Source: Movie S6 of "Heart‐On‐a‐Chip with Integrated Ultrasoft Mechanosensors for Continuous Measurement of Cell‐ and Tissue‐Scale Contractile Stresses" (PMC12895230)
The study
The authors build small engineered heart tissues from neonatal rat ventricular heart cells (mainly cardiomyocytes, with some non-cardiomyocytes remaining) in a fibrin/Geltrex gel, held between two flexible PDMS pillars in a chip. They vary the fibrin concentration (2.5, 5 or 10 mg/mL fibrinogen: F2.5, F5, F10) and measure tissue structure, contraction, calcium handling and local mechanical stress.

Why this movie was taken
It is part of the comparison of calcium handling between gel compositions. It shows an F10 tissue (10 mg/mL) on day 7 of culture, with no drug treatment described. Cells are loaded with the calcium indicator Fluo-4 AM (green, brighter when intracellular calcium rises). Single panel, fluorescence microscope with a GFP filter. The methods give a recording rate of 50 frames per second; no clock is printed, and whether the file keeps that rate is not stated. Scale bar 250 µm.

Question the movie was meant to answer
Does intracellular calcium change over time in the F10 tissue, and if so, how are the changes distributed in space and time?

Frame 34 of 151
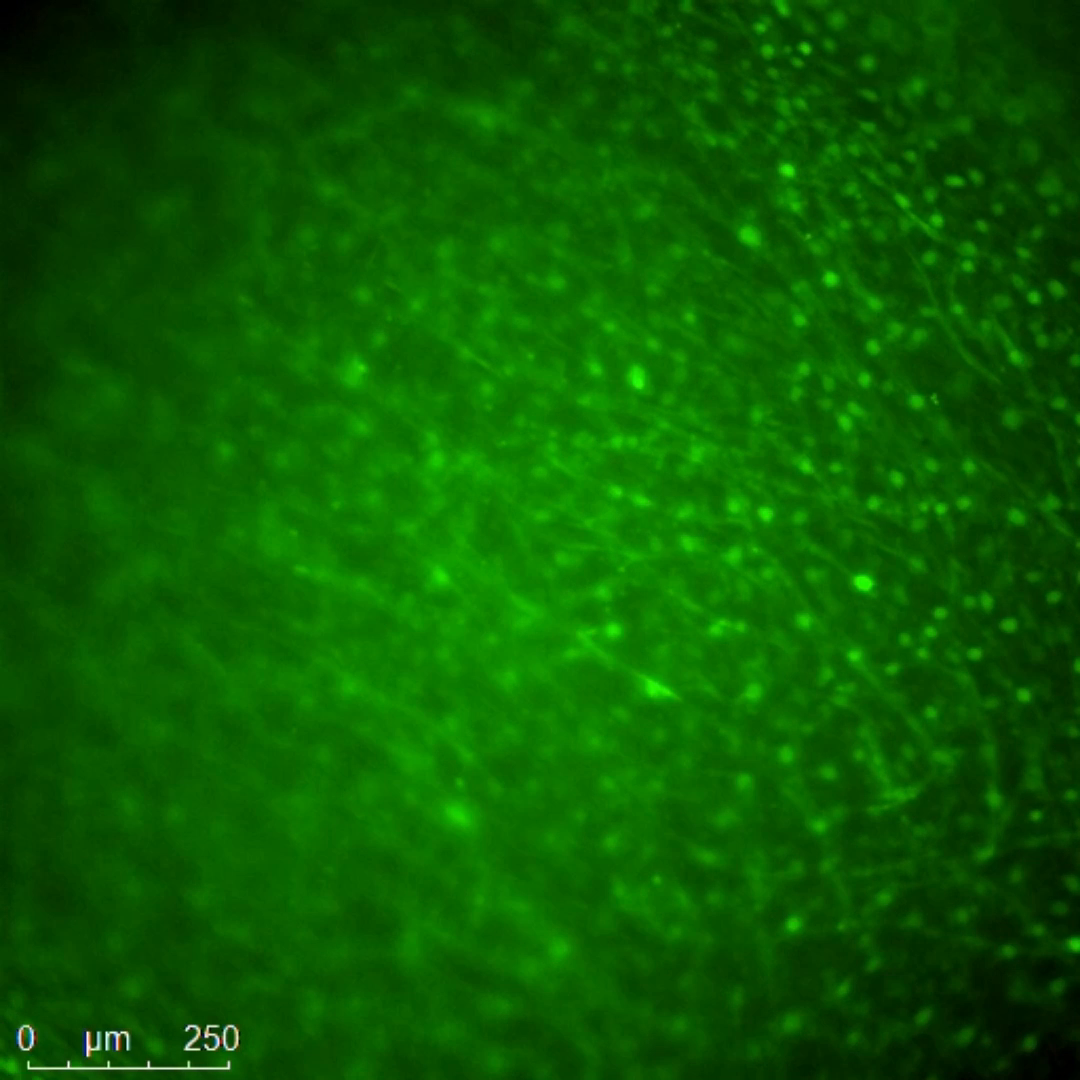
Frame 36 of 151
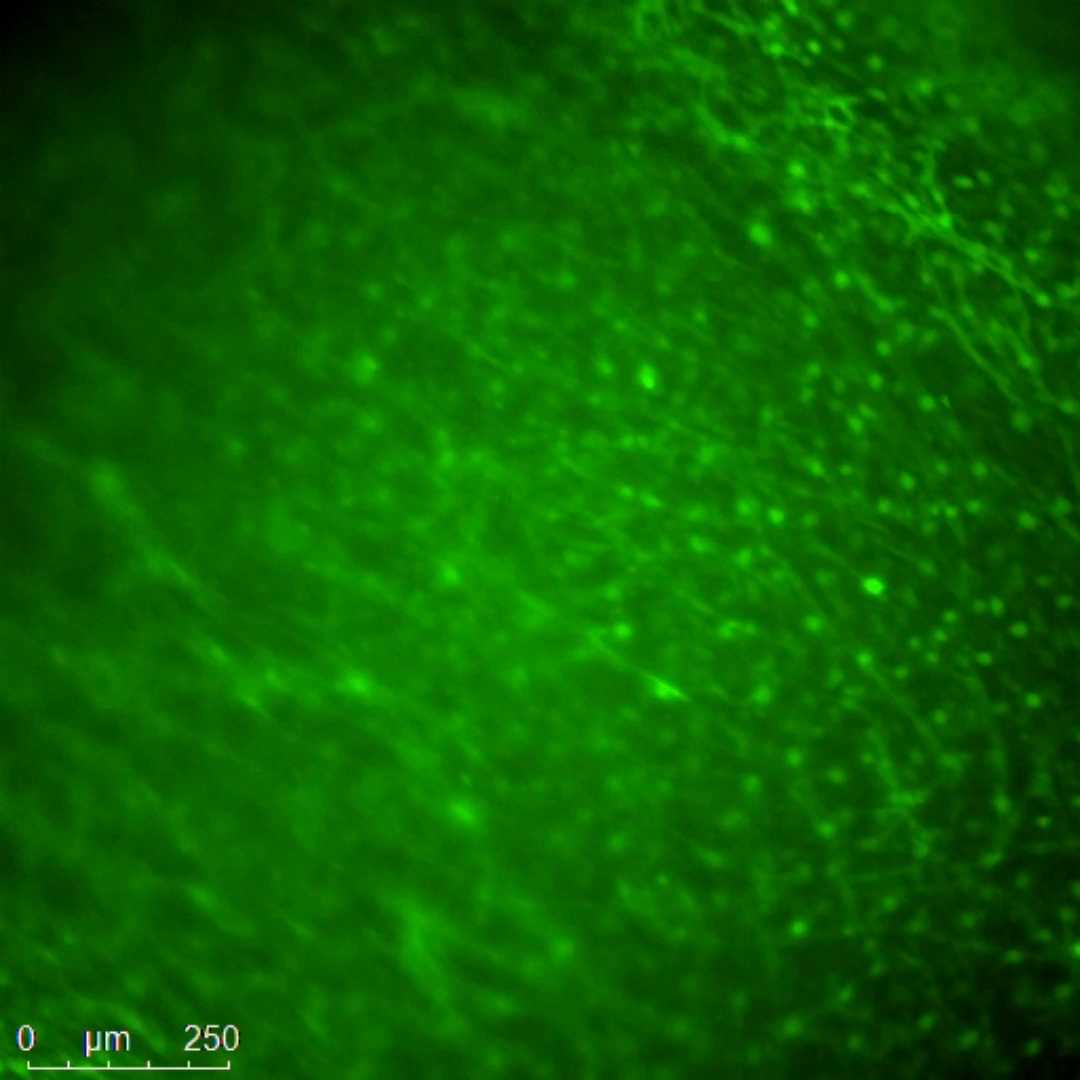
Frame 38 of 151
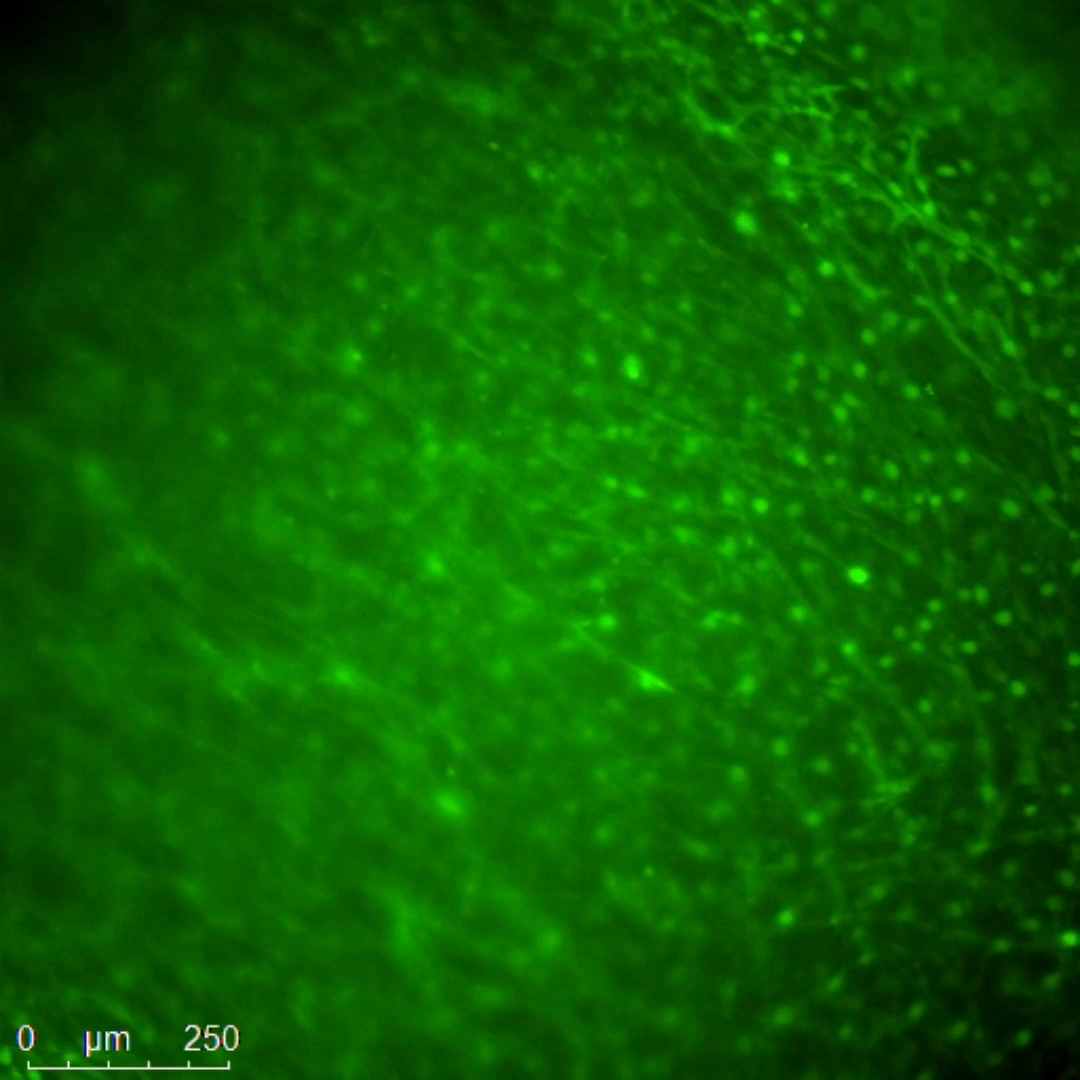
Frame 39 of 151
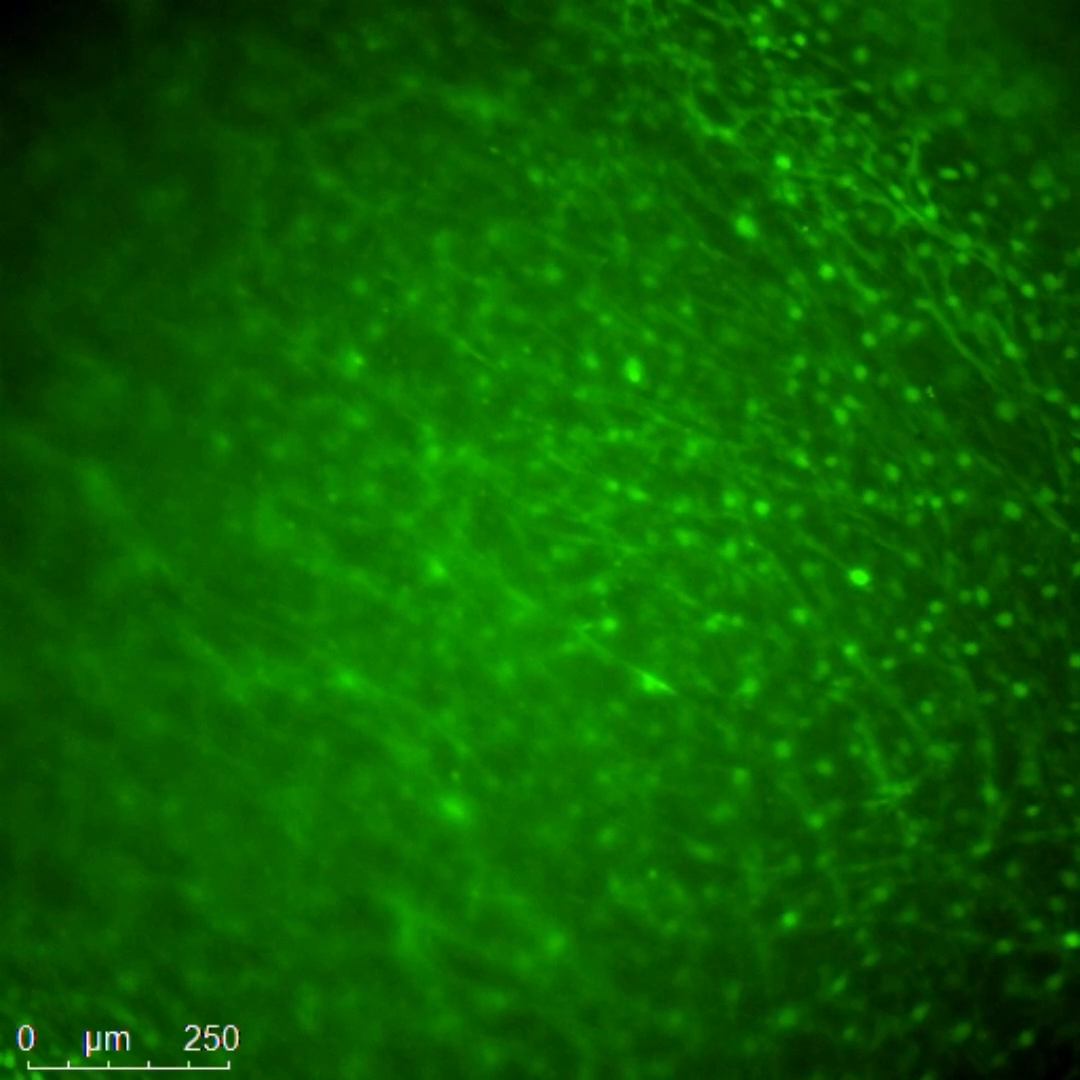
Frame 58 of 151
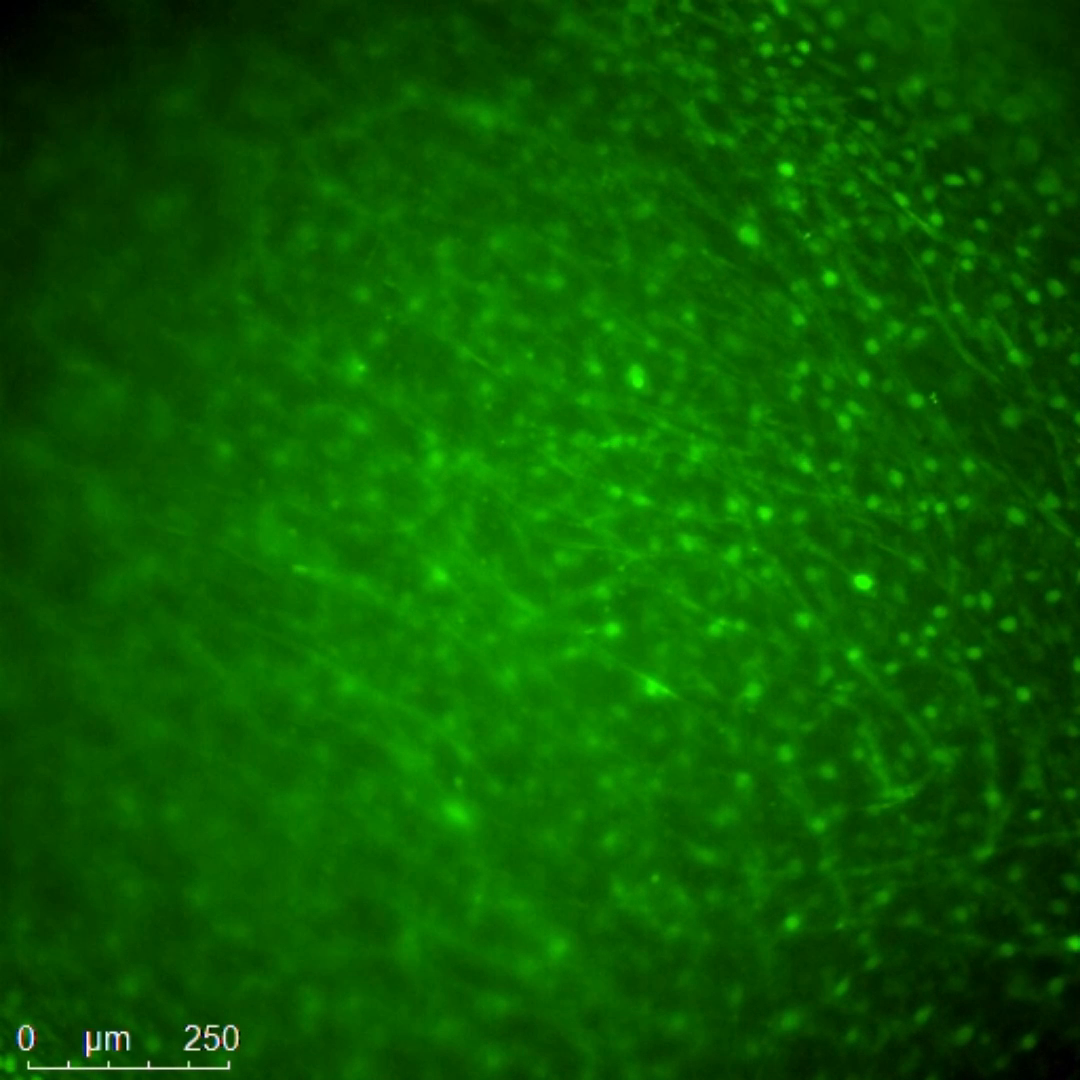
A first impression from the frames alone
The tissue has two kinds of contraction: a local pull and a whole-field two-way swing. In beats 1, 3, 4, 5 and 6, cells move roughly 5-11 µm, mostly toward an active flank, then return. In beats 2 and 7 nearly all cells, silent rounded ones included, shift about 10 µm one way along the strands, swing about 20 µm back through rest to about 9-14 µm on the other side, then recover. The swing beats are two of the three in which the flanks fire within about one frame of each other. Beat 4 also has a short lag but no reported swing, so near-synchrony alone does not explain it. The preceding interval does not explain it either: swing beats follow about 28 and 21 frames, while local beat 3 follows about 23. Inference: the two modes reflect different activation origins or routes, with cardiomyocytes out of view pulling first from one pillar side and then the other. If so, activation order as well as beat strength sets how pillar force and local stress appear, which matters for embedded stress sensors.

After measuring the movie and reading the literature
Excitation route goes with how heart tissue swings
In one lab-grown strip of rat heart tissue, two of seven beats swing the whole visible area about 24 micrometres back and forth along its length, and in those two beats the calcium signal enters along the lower edge and climbs both sides together instead of one side leading.

The tests that would settle the cause cannot be run on these files: pacing from each end, both pillars in view, and more beats and tissues. What follows is an association in seven beats of one tissue.

The observation holds. In five of seven beats the field moves 6-9 µm, mainly across the strands, with only 2.5-4 µm of excursion along them. In beats 2 and 7 it first shifts about 12 µm toward the lower right, then passes back through rest to about 11-12 µm on the other side: 23-24 µm in all, with no intermediate beats. The two swings follow nearly the same path (r = 0.96).

The first reader took these as two kinds of contraction. The swing is better described as a nearly rigid lengthwise shift (96% translation at frame 35) added to the usual local contraction. Without translation, all seven beats share one deformation pattern (r 0.83-0.99), although it is somewhat larger in the swing beats.

Calcium timing picks out the same two beats. The two flanks rise within 0.05 frame of each other in both swing beats, and at least 0.38 frame apart in the other five, at all three thresholds tried. In the swing beats the whole lower edge lights first, and then both flanks. Neither feature alone is enough: beats 5 and 6 also have a leading lower edge, and beats 1 and 3 have its two ends in step. Beat 4 is the closest ordinary beat, about half a frame away. The route measure was chosen after the motion was known.

In beat 2 the field moves 1.4 px while calcium is flat in every region measured. In beat 7 calcium has begun along the lower edge by the first large movement, so a clear lead is seen in one of two.

My preferred explanation is that excitation enters from out of view near the lower-right end, which shortens first and drags the field; the other end then pulls back. Neither pillar is visible, so both pulls are inferred. A hidden region contracting only in those two beats would look the same. A stage bump is unlikely. In-view calcium amplitude was ordinary in swing beats (1.57 and 1.54; others 1.12-1.64).

None of four other movies shows the switch, but two are beside a pillar, one rocks without rest and one is still.

The paper reports irregular regional calcium in F10; its figures show no per-beat route or two-way motion. The nearest paper opened, PMC7511828, shows that pacing site changes motion direction in cell sheets. What is left as new is spontaneous switching in one pillar-held strip: a modest new case of a known kind, and a caution that mid-tissue displacement may not track contraction strength.

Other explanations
(a) An out-of-view region that contracts only in beats 2 and 7 (own pacemaker, or block in the other five). Gives the same lead motion and entry. For: swing size jumps with no intermediate. Against: nothing in the file. About 0.3; not separable here.
(b) Stage or chip disturbance. Against: occurs twice on the same path, within a frame of calcium, returning to within about 0.5 px of rest. No fixed object in view, so not formally excluded. About 0.03.
(c) A stronger beat overall. For: residual deformation is 10-45% larger in swing beats. Against: in-view calcium is 1.57 and 1.54, inside the range of the others (1.12-1.64); cross-strand pull 6.1 and 6.8 px against 4.5-6.7. Out-of-view strength unmeasured. About 0.15.
(d) Elastic recoil as the return phase. The return is as large as the first phase and decays without ringing; recoil may contribute. About 0.2 for the return only.
(e) Preceding interval. By earliest half-rise, swing beats follow 26.9 and 22.4 frames, local beat 3 follows 23.9, between them. Not an explanation here; n small.
(f) Motion artefact in calcium timing. Raw intensity made the lower-right edge last in swing beats, the opposite of the final reading. Strand-contrast projection, less sensitive to uneven light, puts it among the first.

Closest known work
Nearest: PMC7511828 (opened at keyword passages). hiPSC-CM sheets with field potentials and motion vectors; changing the pacing site changes direction and order of contraction and relaxation motion. Same: excitation origin shapes motion. Left as new: spontaneous switching between two motion classes within one pillar-held 3D strip, with field-wide reversal along its axis (2 of 7 beats).
PMC13492994 (opened at keyword passages): cardiac microbundles, strain asynchrony and wave metrics from bright-field; no calcium-route link to beat type in the passages read.
PMC10965069 (opened at keyword passages): subdomain tracking; variation between tissues; calcium as future work.
PMC10250274, PMC4512705 (abstracts only): activation sequence and regional strain or contraction heterogeneity in whole heart or model. That early muscle shortens while late muscle is stretched is established knowledge, not tested here.

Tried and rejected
Raw calcium onset at the lower-right edge gave the opposite order in swing beats; replaced by strand-contrast projection. Plane-fit direction alone does not separate the classes: beats 5 and 6 also have an upward component, and the fit is approximate (R2 0.75-0.95). 'Motion leads calcium in both swing beats' was narrowed to 1 of 2 after a check. 'Local deformation unchanged' was narrowed to 'same pattern, somewhat larger'. S5 phase folding failed, replaced by beat alignment, not decisive. First registration script failed, rerun in a check. Frame rate: S5 peaks every 8.0 frames would be about 6 Hz at 50 fps, against about 2.7 Hz in Fig 5A, so times stay in frames. Searches in checks gave nothing closer.

